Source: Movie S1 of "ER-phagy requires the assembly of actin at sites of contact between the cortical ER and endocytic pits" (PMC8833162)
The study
The authors ask which proteins are needed for ER-phagy, the selective autophagy of pieces of endoplasmic reticulum, in Saccharomyces cerevisiae. They test whether actin assembly and endocytic sites at the plasma membrane have a role.

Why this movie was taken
To follow an ER-phagy receptor and an actin marker together in living cells. Cells express Atg40-3xGFP (receptor for ER-phagy of the cortical ER) and Abp1-mCherry (actin-binding protein of the cortical actin cytoskeleton). They lack Rtn1 (rtn1Δ), which makes the cortical ER collapse into a few large sheets with gaps between them. Rapamycin was given for 3 h to induce ER-phagy. Three panels, apparently left to right: Atg40 (green), Abp1 (shown in magenta), merge. Spinning disk confocal; 54 frames per channel over about 3 min (roughly 3 s apart), played at 2 frames per second. No clock or scale bar is printed.

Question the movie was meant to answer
How do Atg40 and Abp1 each behave over time, and how do their positions relate to each other?

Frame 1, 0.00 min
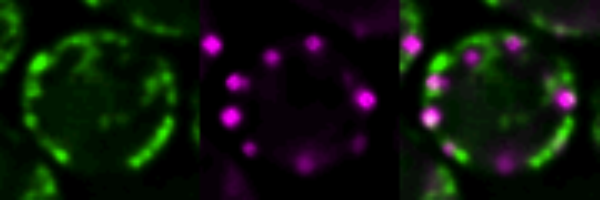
This yeast cell keeps much of its ER flattened beneath the plasma membrane. Atg40 sits in that cortical ER and, in ER-phagy, binds Atg8 so that a piece of ER is wrapped into an autophagosome and sent to the vacuole; rapamycin, by inhibiting TORC1, induces this and raises Atg40 levels. The same cortex hosts endocytic sites, where Arp2/3-driven branched actin bends the membrane inward. Abp1 binds that actin, so it marks a site only during its late phase, in other yeast work roughly 10–20 s. Cortical ER normally limits access to the plasma membrane, and endocytosis favours ER-free areas. Losing Rtn1 exaggerates those gaps, making it easier to ask whether actin patches meet the ER, and where.

After 3 h of rapamycin, Atg40 lines the cortex in broken stretches, with one long segment ending at a wide gap and a brighter focus on the opposite side that could be an ER-phagy site or just dense ER. Abp1 forms separate patches around the cortex, unequal in brightness, probably because they are at different stages of assembly. One lies in the wide Atg40 gap; others touch Atg40 segments or their ends, and a few overlap. A single optical section cannot separate contact from chance proximity; persistence and timing will be the test.

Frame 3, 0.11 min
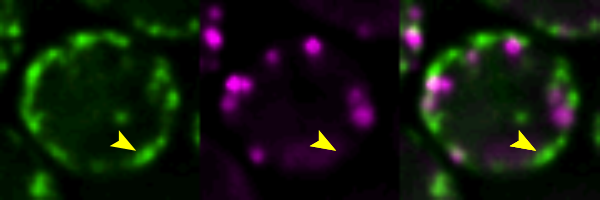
Actin patches turn over within seconds here, while the ER beneath them mainly redistributes. The Abp1 patch in the wide Atg40 gap loses its compact form and fades to a haze, as expected when a patch disassembles or its vesicle moves inward, although it could also have left the focal plane. The faint Abp1 on the long Atg40 segment disappears too. On the far side, a strong patch is lost between the last two frames and a dimmer one lies nearer its neighbour; three-second sampling cannot separate a moving patch from a new one.

The bright Atg40 focus noted earlier has spread into a longer stretch, which favours mobile or dense ER over a stable ER-phagy site. The long segment, meanwhile, has thinned at one end, leaving Atg40 concentrated near the other. The authors' arrowhead marks this accumulation, which has no discrete Abp1 patch yet. If it is a forming ER-phagy site, Atg40 has gathered there without detectable patch actin; whether actin arrives is the test.

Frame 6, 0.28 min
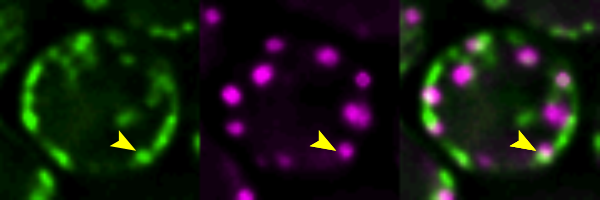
Actin has now assembled where Atg40 had already gathered. At the marked site, the elongated Atg40 accumulation draws into a compact focus as a faint Abp1 patch appears beside it; Abp1 brightens over the next two frames, its centre slightly to the interior side of Atg40. This order fits an ER-phagy site meeting a newly assembling endocytic site. Abp1 reports only the late actin phase, however, so the endocytic coat could have been there before Atg40 gathered. By the end the focus looks smaller and its adjoining segment brighter, so some Atg40 may be flowing back.

Chance encounter remains possible, because patches are plentiful. On the opposite side, a bright patch leaves the Atg40-lined cortex and moves inward over about 6 s, probably actin carrying an internalised vesicle, while Atg40 stays behind. Its neighbour brightens almost in place and another assembles along the same ER. What would distinguish the marked site is Atg40 moving inward with the actin, which has not clearly happened yet.

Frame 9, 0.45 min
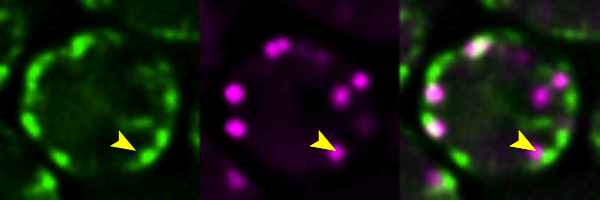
Actin at the marked site is reaching the end of its cycle and begins to separate from Atg40. Abp1 stays bright for about 14 s, then its patch shifts along the cortex toward the Atg40 gap. Atg40 does not follow: its focus is weakest at 0.34 min, near the Abp1 peak, then regathers, and by 0.45 min it is a bright cortical focus lying beside the patch rather than under it. ER therefore flows back to the cortex while actin leaves, as expected if an endocytic vesicle departs and most ER stays put; a small Atg40 fragment carried with the actin could be too dim to resolve.

Elsewhere, the patch that had moved inward fades within about 3 s, consistent with actin disassembly after internalisation. On the other flank a blurred patch dims before a compact one appears deeper in the cell, perhaps entering the focal plane. At the upper cortex, Atg40 condenses as Abp1 brightens over it, so close pairing is not unique to the marked site. Two patches also persist on the Atg40-lined left flank, showing that actin can assemble close to ER, not only in gaps.

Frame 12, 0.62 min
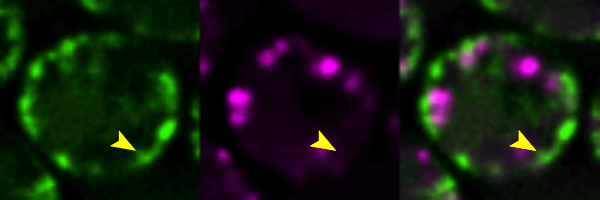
Actin at the marked site completes its cycle while the ER stays behind. The bright Abp1 patch is lost within one 3 s step, leaving only haze toward the Atg40 gap, as expected if actin disassembles after internalisation or the vesicle leaves focus. A weaker patch then lies just inside the cortex toward the gap at 0.57 min, already clear of the Atg40 focus, and sits deeper by 0.62 min. It could be the same patch returning to focus as it moves inward, or a new one. Atg40 does not accompany it: it remains at the cortex as a long stretch, then thins there while a bright focus forms farther along the same segment. Redistribution within continuous ER is likelier than delivery to the vacuole; this encounter shows no clear Atg40 internalisation.

Other pairings also loosen. At the upper cortex, Atg40 spreads out as one Abp1 patch moves inward, and a small, faint Atg40 loop appears beside it for one frame, too briefly to call a detached ER fragment. On the left flank, the lower patch moves toward its neighbour, leaving cortical Atg40 behind. Near the upper right, two patches give way to one large one, through merging or loss of one.

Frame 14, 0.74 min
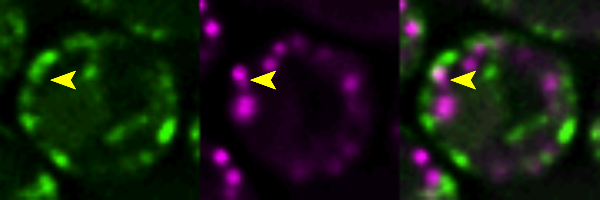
A second encounter begins on the upper left flank, with actin assembling on ER that already carries Atg40. A small Abp1 patch appears there at 0.68 min over a fairly even Atg40 stretch; by 0.74 min it is brighter, and Atg40 has condensed into a thick, bright segment whose lower end overlaps it. The new arrowhead marks this site. Here the strong Atg40 accumulation follows detectable actin, unlike at the first site, although a small Atg40 focus lay there at 0.62 min. Gathering on this scale is therefore not a fixed prelude to actin.

At the first site no discrete patch returns. Its Atg40 segment breaks into a small remnant and the persistent focus farther along. An Atg40 rod appears inside the cell nearby, probably internal ER coming into focus rather than delivered cargo.

On the left flank, the paired patches become one broad patch deeper in the cell while Atg40 stays cortical. The large upper-right patch vanishes within 3 s.

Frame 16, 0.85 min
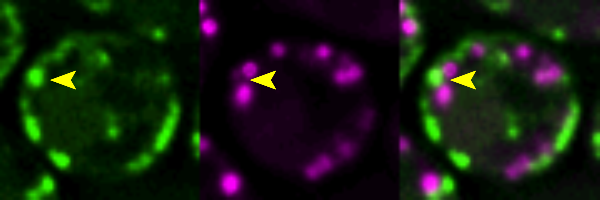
At the second site, Atg40 condenses as one actin patch gives way to another. The thick segment draws down into one focus at 0.79 min, where Atg40 and Abp1 overlap most. By then a second, weaker Abp1 patch is already visible just inward of the first, touching it. By 0.85 min the patch over Atg40 has faded to a haze while this inner one remains, so they are probably two neighbouring endocytic sites out of phase rather than one patch travelling inward. The Atg40 focus meanwhile becomes round and bright and stays at the cortex. The deeper patch also shifts up beside the focus. Actin may help gather or pinch ER here, but the focus has not moved inward, so uptake is unproven.

At the first site, the remnant and focus rejoin into one long Atg40 stretch, supporting redistribution within continuous ER over loss to the vacuole. New Abp1 assembles where that stretch meets the gap. The internal rod shrinks to a bright dot that then weakens, which fits an ER tubule turning end-on as well as a detached fragment.

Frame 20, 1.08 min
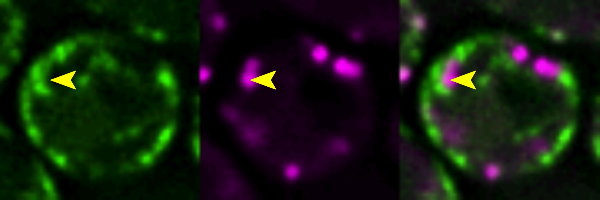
A second actin patch takes over at the second site and the ER bends inward beside it. The small inner patch brightens by 0.91 min and partly overlaps Atg40, while the larger patch separates down the flank. Atg40 then spreads thinly along the cortex by 0.96 min. The whole flank smooths together, so a focal shift may contribute, but this argues against the round focus having been a stable, pinched-off fragment.

Atg40 thickens again by 1.02 min and sends a short prong inward from the cortex, between the two Abp1 patches. By 1.08 min the prong curls against a single elongated Abp1 patch, formed by merging or by one patch shifting as the other is lost. This is the clearest hint yet of ER deforming where actin acts. Actin might be pulling it in, but the prong is still attached, and a tubule extending independently would look similar.

Elsewhere, Abp1 appears on the long Atg40 segment and fades within about 10 s, and another patch assembles in the lower gap. The internal Atg40 dot becomes a rod again, favouring an ER tubule over a detached fragment.

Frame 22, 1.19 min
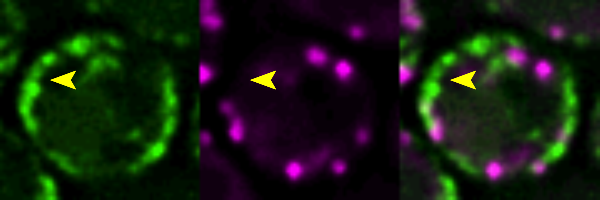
The second encounter ends much as the first did: actin leaves, and the ER settles back against the plasma membrane. By 1.13 min the elongated Abp1 patch has dropped to a faint remnant displaced inward and up the flank, probably actin disassembling around an internalised vesicle. The Atg40 prong is still bent inward then, so it outlasts most of that actin. However, another Abp1 patch now touches its lower side, so actin force on it cannot be ruled out. By 1.19 min both this contact and the prong are gone, leaving a bright Atg40 focus at the cortex. Retraction fits better than scission, since no detached Atg40 fragment appears nearby, although one could have left the focal plane.

Farther down the flank, a small Abp1 patch brightens on Atg40-lined cortex, while the one in the lower gap persists. On the opposite side, Atg40 spreads from separate foci into a nearly continuous lining, again suggesting redistribution within connected ER.

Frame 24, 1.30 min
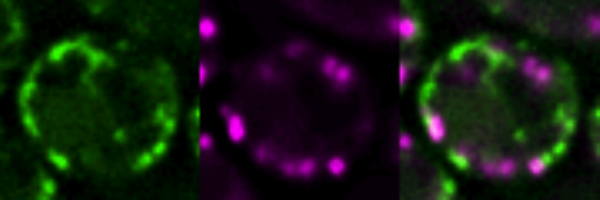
The second encounter leaves the ER attached at the cortex. Its Atg40 focus stretches into a short band by 1.25 min and is dimmer by 1.30 min, with no patch actin beside it, so retention and spreading within the ER remain likelier than uptake.

Actin instead builds at ER edges. Farther down the flank, the Abp1 patch grows into a large, bright body where the Atg40 lining ends. Beyond it, a thin Atg40 stretch condenses by 1.25 min into a short, separate-looking segment, leaving the patch in the break. Actin may be clearing ER from this spot, or assembling where ER has withdrawn; the order cannot be resolved. Across the lower gap, another Abp1 patch brightens and stays on the tip of the opposite Atg40 segment.

Where the upper cortical lining bends inward, Atg40 forms a strand reaching into the cell by 1.30 min, with only faint Abp1 nearby. This probably is a tubule linking cortical to internal ER, and shows that inward-pointing ER need not accompany a strong actin patch.

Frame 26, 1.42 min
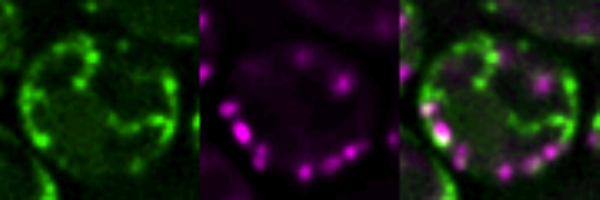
The ER is now visibly linked from the plasma membrane into the cell. Across from the second site, a faint Atg40 strand leaves the cortex at 1.36 min and becomes a branching tubule by 1.42 min, reaching the area of the earlier dot and rod. That dot was therefore probably a tubule crossing focus, not a detached fragment. No discrete Abp1 patch sits at its root. The upper strand also persists, now a hook with a bright tip but still attached.

On the lower flank of the second site, Atg40 refills the break by 1.36 min beneath the large Abp1 patch, which weakens my idea that actin was clearing ER there. Atg40 then condenses into a focus overlapping that long-lived patch, so here actin precedes accumulation. Just above, another Abp1 patch brightens beside a new, short inward Atg40 prong.

Across the lower gap, Atg40 withdraws to a weak focus as Abp1 patches line the vacated cortex, fitting ER–actin exclusion, though a focal shift may contribute.

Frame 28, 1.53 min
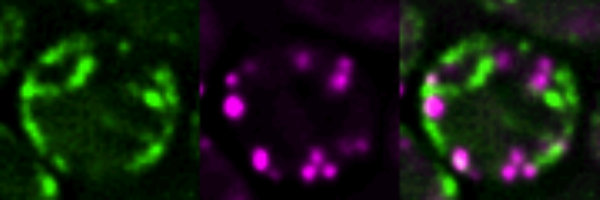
Internal ER is remodelling on the same scale of seconds as actin patches turn over. The branched tubule across from the second site loses its visible attachment to the cortex by 1.47 min, leaving a short central remnant that fades, while an Atg40 loop forms nearer the cortex. By 1.53 min, part of that loop is a thick, bright body just inside the lining. Retraction or tubule refolding is likelier than scission, although focus could hide the link. Two Abp1 patches now lie close beside the body, making it a candidate ER–actin encounter.

On the second site's flank, one of two neighbouring Abp1 patches disappears as the other enlarges, by merging or by disassembly alongside new growth. The Atg40 focus beneath the lost patch spreads along the cortex, again favouring retention. The inward prong just above lengthens toward the hook, now a rod.

At this flank's edge of the lower gap, where an Atg40 focus had persisted through most of the first 1.3 min, Abp1 builds into a large patch over Atg40 that is now weak. Actin may displace ER here or use membrane it has left. Across the gap, Atg40 refills vacated cortex as Abp1 clusters in the remaining gap, so any exclusion is brief and reversible.

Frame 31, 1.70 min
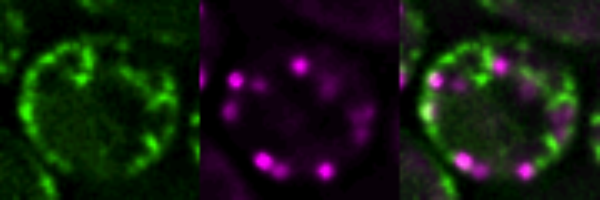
Where ER reaches into the cell beside actin, it again ends up back at the plasma membrane. On the second site's flank, the Atg40 prong shortens and thickens between two Abp1 patches by 1.58 min, then flattens along the cortex, overlapping the larger patch at 1.64 min. That patch dims sharply by 1.70 min, its remnant on the inner side of bright cortical Atg40, so actin turns over while the ER is retained.

The candidate body on the opposite side becomes a bar rooted in the cortex, with a single enlarged Abp1 patch at its inner tip at 1.58 min. Actin could be pulling this tip, but Abp1 then fades and shifts inward while Atg40 spreads into a branching strand, again without clear uptake.

The upper Atg40 rod resolves into two beads by 1.64 min, then a hook joined to the cortex. Separate-looking beads are therefore weak evidence of scission. In the lower gap, the cluster of three Abp1 patches dwindles to one, but the large patch at the near edge stays bright over weak Atg40 as a smaller neighbour strengthens beside it.

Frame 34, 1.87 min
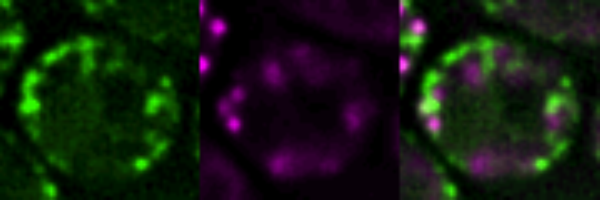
Actin and ER meet again on the second site's flank, and here Atg40 gathers first. The old actin remnant is gone by 1.75 min, when cortical Atg40 forms a thick, bright stretch with no discrete patch on it. By 1.81 min two weak Abp1 foci overlap that stretch. By 1.87 min the lower one has brightened and Atg40 has condensed into a focus among three patches. This repeats the first site's order, but the patches are crowded, so chance overlap remains possible. Just above, a bright patch shifts inward by 1.81 min without cortical Atg40 following, as an internalising vesicle would.

The Abp1 patch beside the upper hook vanishes within 3 s as the hook becomes a detached-looking rod. By 1.81 min a thinner strand is joined to the cortex, so scission is unlikely.

On the opposite side, a compact Abp1 patch appears inside the cortex at 1.81 min. Atg40 thickens into a body against it by 1.87 min, here after actin. At the lower gap's edge, the large patch is gone by 1.75 min and an Atg40 focus brightens there until 1.81 min. Actin in the gap then dims to one weak patch and haze.

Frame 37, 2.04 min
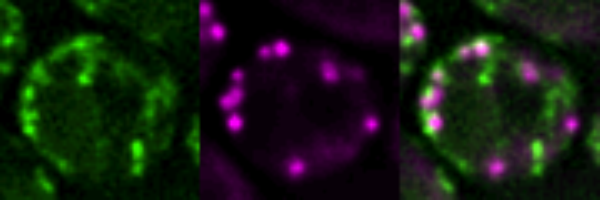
The second site's flank gives its strongest ER–actin pairing so far, yet the ER disperses before the actin does. By 1.92 min Atg40 condenses into a large round focus between two Abp1 patches. It elongates along the cortex by 1.98 min as the lower patch brightens over it, then breaks into smaller cortical beads while Abp1 stays bright. Dispersal along connected ER is again likelier than uptake, because nothing moves inward.

At the upper cortex, Abp1 assembles over condensing Atg40. The hook looks cut off at 1.98 min but has rejoined the cortex by 2.04 min.

Opposite, the Atg40 body opens into a strand network set inward as a new Abp1 patch brightens outside it, suggesting actin on ER-poor membrane. At the lower gap's edge, Atg40 condenses, then becomes an inward rod with only diffuse Abp1 nearby, so patch actin seems unnecessary for this reshaping. The remaining lower-gap patch persists through 1.98 min; at 2.04 min a brighter one lies farther along, moved or new.

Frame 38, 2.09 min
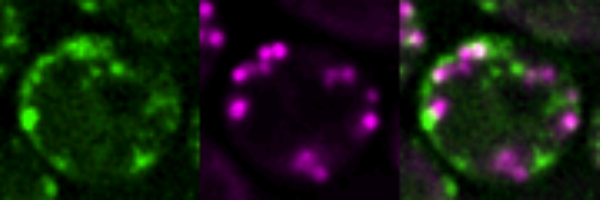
Atg40 reassembles at the second site: the cortical beads give way within one 3 s step to a single large, bright focus, with a thin continuous lining above it. The dispersal in my last note was therefore not the end of this encounter. Gathering this fast fits ER flowing together within a connected network better than assembly of a new autophagic structure, though a focal shift may contribute.

Actin beside it also reorganises. The crowded lower Abp1 patches become one enlarged patch on the inner, upper side of the focus, by merging or by loss of one as the other moves. Actin now sits where it could draw ER inward, but Atg40 still lies at the cortex.

The upper hook gives way to separate-looking Atg40 dots, probably a tubule partly out of focus. At the lower gap, the inward Atg40 rod settles into a compact body near the cortex; the Abp1 patch dims and spreads inward as another appears nearer that ER.

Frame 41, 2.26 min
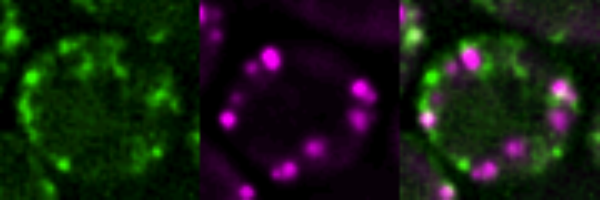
Actin renews itself at the second site while the ER stays at the plasma membrane. The Atg40 focus lengthens along the cortex by 2.15 min as a small Abp1 patch appears on its lower end. By 2.21 min this patch is bright and overlaps a re-condensed Atg40 focus, while the older inner patch has dimmed and then nearly fades, probably actin disassembling around a vesicle. Long-lasting actin here therefore reflects at least partly successive endocytic events. Atg40 thins along the flank by 2.26 min but still overlaps the newer patch, with no clear inward fragment.

A similar pairing forms at the lower gap's edge: Atg40 draws from a stretch into a focus by 2.21 min, with weak Abp1 nearby that brightens beside it by 2.26 min. Across the gap, the compact Atg40 body disperses.

On the opposite side, the inward Atg40 strand gathers into a branched cluster as Abp1 brightens strongly over it. The upper dots join into an arch at 2.15 min, supporting tubules crossing focus.

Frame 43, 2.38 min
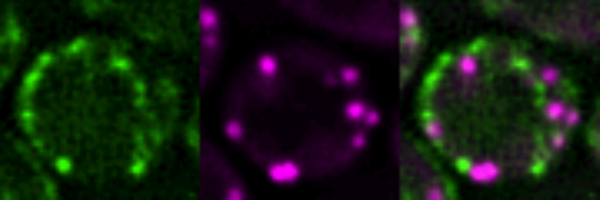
The second site goes through one more pairing, and again the actin withdraws while the ER stays at the plasma membrane. By 2.32 min Atg40 has re-condensed into a thick focus almost fully overlapping the bright Abp1 patch. By 2.38 min that patch has dimmed and shifted slightly inward and down the flank, while Atg40 spreads into a nearly continuous lining. Retention within connected ER remains likelier than uptake. At the upper cortex, a bright patch also moves inward, leaving Atg40 behind.

At the lower gap's edge, the paired Abp1 patches grow into one large body as neighbouring Atg40 stretches, then rounds into a focus beside it. Across the gap, Atg40 gathers into a bright body with only Abp1 haze nearby, so gathering again needs no strong patch.

On the opposite side, the large patch gives way to several smaller ones. The Atg40 cluster beneath it disperses, and an Atg40 strand now runs just inside most of these patches, fitting actin assembly on plasma membrane that the ER has vacated.

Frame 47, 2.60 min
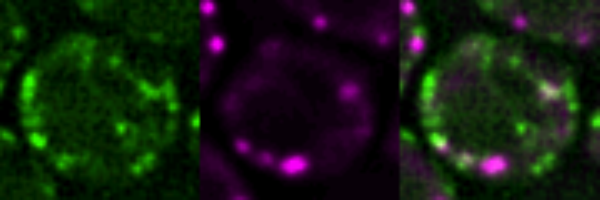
Actin again cycles off the second site's flank, and a new pairing starts lower down with actin first. An Abp1 patch, moved or new, brightens higher on the flank at 2.43 min between two Atg40 foci. It slips inward and dims by 2.49 min, then is gone by 2.55 min, while Atg40 remains cortical. Below, weak Abp1 appears at 2.43 min and brightens over sparse ER; only by 2.60 min does a bright Atg40 focus overlap it. Actin may locally gather ER, or ER may simply flow in.

At the lower gap's edge, the large Abp1 body briefly resolves into two patches, so it was probably neighbouring endocytic sites. The adjacent Atg40 focus weakens as a faint patch appears over it.

Opposite, Atg40 strands rearrange into a branch, with Abp1 at its junction by 2.60 min. A deeper Atg40 dot persists from 2.49 min without patch actin: a detached fragment or an end-on tubule. Several patches vanish together at 2.60 min, so a focal shift may contribute.

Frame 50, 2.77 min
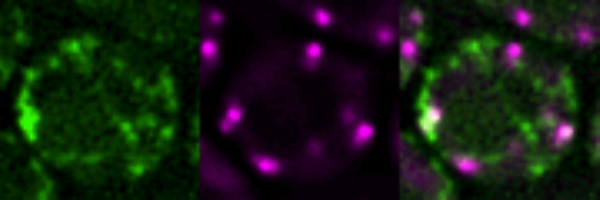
Atg40 gathers again on the second site's flank, and actin follows. The lower Abp1 patch there disappears by 2.66 min as Atg40 fills out a thick cortical stretch with only Abp1 haze. Two patches form on it by 2.72 min; by 2.77 min they have brightened and drawn together, and Atg40 has condensed into a large focus beneath them. Actin lies on the inner face, where it could pull ER inward, but Atg40 remains cortical.

On the opposite side, the Abp1 at the branch is gone within 3 s while the ER persists. Lower down, a new patch appears at 2.66 min on an Atg40 strand, and both brighten by 2.72 min; Atg40 then weakens as actin stays bright. The deeper dot becomes part of a strand, favouring a tubule over a fragment.

Actin also assembles where ER is sparse: a patch brightens in an Atg40-poor stretch of upper cortex. At the lower gap's edge, the large patch fades as its neighbour grows, fitting successive endocytic events.

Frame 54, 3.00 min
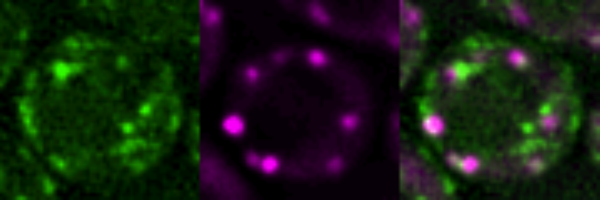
Near the end, actin and ER may move inward together. On the side opposite the second site, an Abp1 patch shifts inward and overlaps a small Atg40 focus by 2.94 min. By 3.00 min an Abp1 patch and the Atg40, now a separate-looking dot, both lie deeper and adjacent. This is a good candidate for ER drawn in by actin, but two Abp1 patches were there at 2.94 min and only one remains, lying between their old positions, so which one it is stays open. The Atg40 was also already inside the cortex, and tubules here repeatedly cross focus. The sequence ends too soon to see detachment or vacuolar delivery.

The second site repeats its earlier outcome: Atg40 stretches and thins along the cortex by 2.94 min, while the two Abp1 patches become one that stays bright.

At the upper cortex above it, weak Abp1 appears beside an inward Atg40 strand at 2.89 min. Atg40 then condenses into a dot that brightens and shifts outward, toward the strengthening patch, by 3.00 min. Actin may help capture ER here, but order varied between encounters, and crowding allows chance.

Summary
In this rapamycin-treated rtn1Δ cell, two systems share the cortex. ER carrying Atg40 constantly redistributes, while endocytic sites assemble and disassemble Abp1-marked actin, with a median patch lifetime of about 17 s. At the start, Atg40 lined the cortex in broken stretches, with Abp1 patches on the ER, at its ends and in its gaps. At the first arrowed site, Atg40 gathered by 0.11 min and Abp1 was beside it from 0.17 to 0.45 min. That patch was lost by 0.51 min, while Atg40 stayed cortical. At the second site, pairing began around 0.68–0.74 min with two successive patches, and it recurred along that flank to the end. Atg40 condensed, sometimes bent inward (1.02–1.13 min), then spread along the cortex again. Internal Atg40 strands linked to the cortex (1.42 min) showed that several detached-looking dots were probably tubules crossing focus. At 3.00 min an Atg40 dot and an Abp1 patch lay deeper together, but the movie ended there. I saw no clear scission or vacuolar delivery.

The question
Partly answered. Abp1 forms short-lived patches, about half of which move inward before fading, whereas Atg40 gathers into foci and disperses within persistent ER. They meet repeatedly and transiently, with partial overlap or side-by-side contact (0.23, 0.79, 1.42, 2.09, 2.32 and 2.77 min), but Abp1 also assembles where Atg40 is sparse. Order varies: Atg40 gathered first at 0.11–0.28, 1.75–1.87 and 2.66–2.77 min, and Abp1 came first at 0.68–0.74, 1.36–1.42 and 2.43–2.60 min. Patches arose on cortex somewhat richer in Atg40 than average, yet Atg40 at those places was on average no brighter while a patch was present than at other times. The arrowed encounters are therefore real overlaps, but across this cell they are not more frequent in time than shared territory would give. The pairing is compatible with ER-phagy sites meeting endocytic sites; one cell and one focal plane cannot exclude chance or show that actin drives ER-phagy.

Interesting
1. Few Atg40 foci last: about 6% belong to foci traceable for 30 s, against roughly 80% for Scs2, another cortical ER protein, in the sister movie of the same strain background. In earlier work, rapamycin-induced Atg40 puncta needed autophagosome formation and grew together with Atg8 [PMC7335187]. Many foci here may instead be reversible ER condensations, with few committing to autophagy. I am moderately confident, since focus shifts and the comparison of single cells limit it. Fast volumetric imaging with Atg8 or Atg11 and a general ER marker would separate receptor clustering from ER density and identify committed sites.

2. ER and actin may alternate at one gap edge. There, Atg40 was bright through most of 0.28–1.30 min without a strong patch, dimmed while a large Abp1 patch stood there (1.47–1.70 min), recovered by 2.21 min, and faded again as Abp1 returned (2.72–2.94 min). This would fit endocytosis starting outside ER-covered membrane, as found in other yeast [PMC3322162], but the same was not seen at the two arrowed sites. Confidence is low to moderate. Early coat markers such as Ede1 or Sla1 with an ER marker would show whether ER leaves before the site forms.

3. ER sometimes bends inward beside actin (1.02–1.13, 1.58 min), yet other strands extend with only weak or diffuse Abp1 (1.30, 1.42 min). Patch actin may pull some ER, while another process moves the rest. Confidence is low for pulling and moderate for patch-independent movement. Arp2/3 inhibition, latrunculin and tracking in three dimensions could separate these.

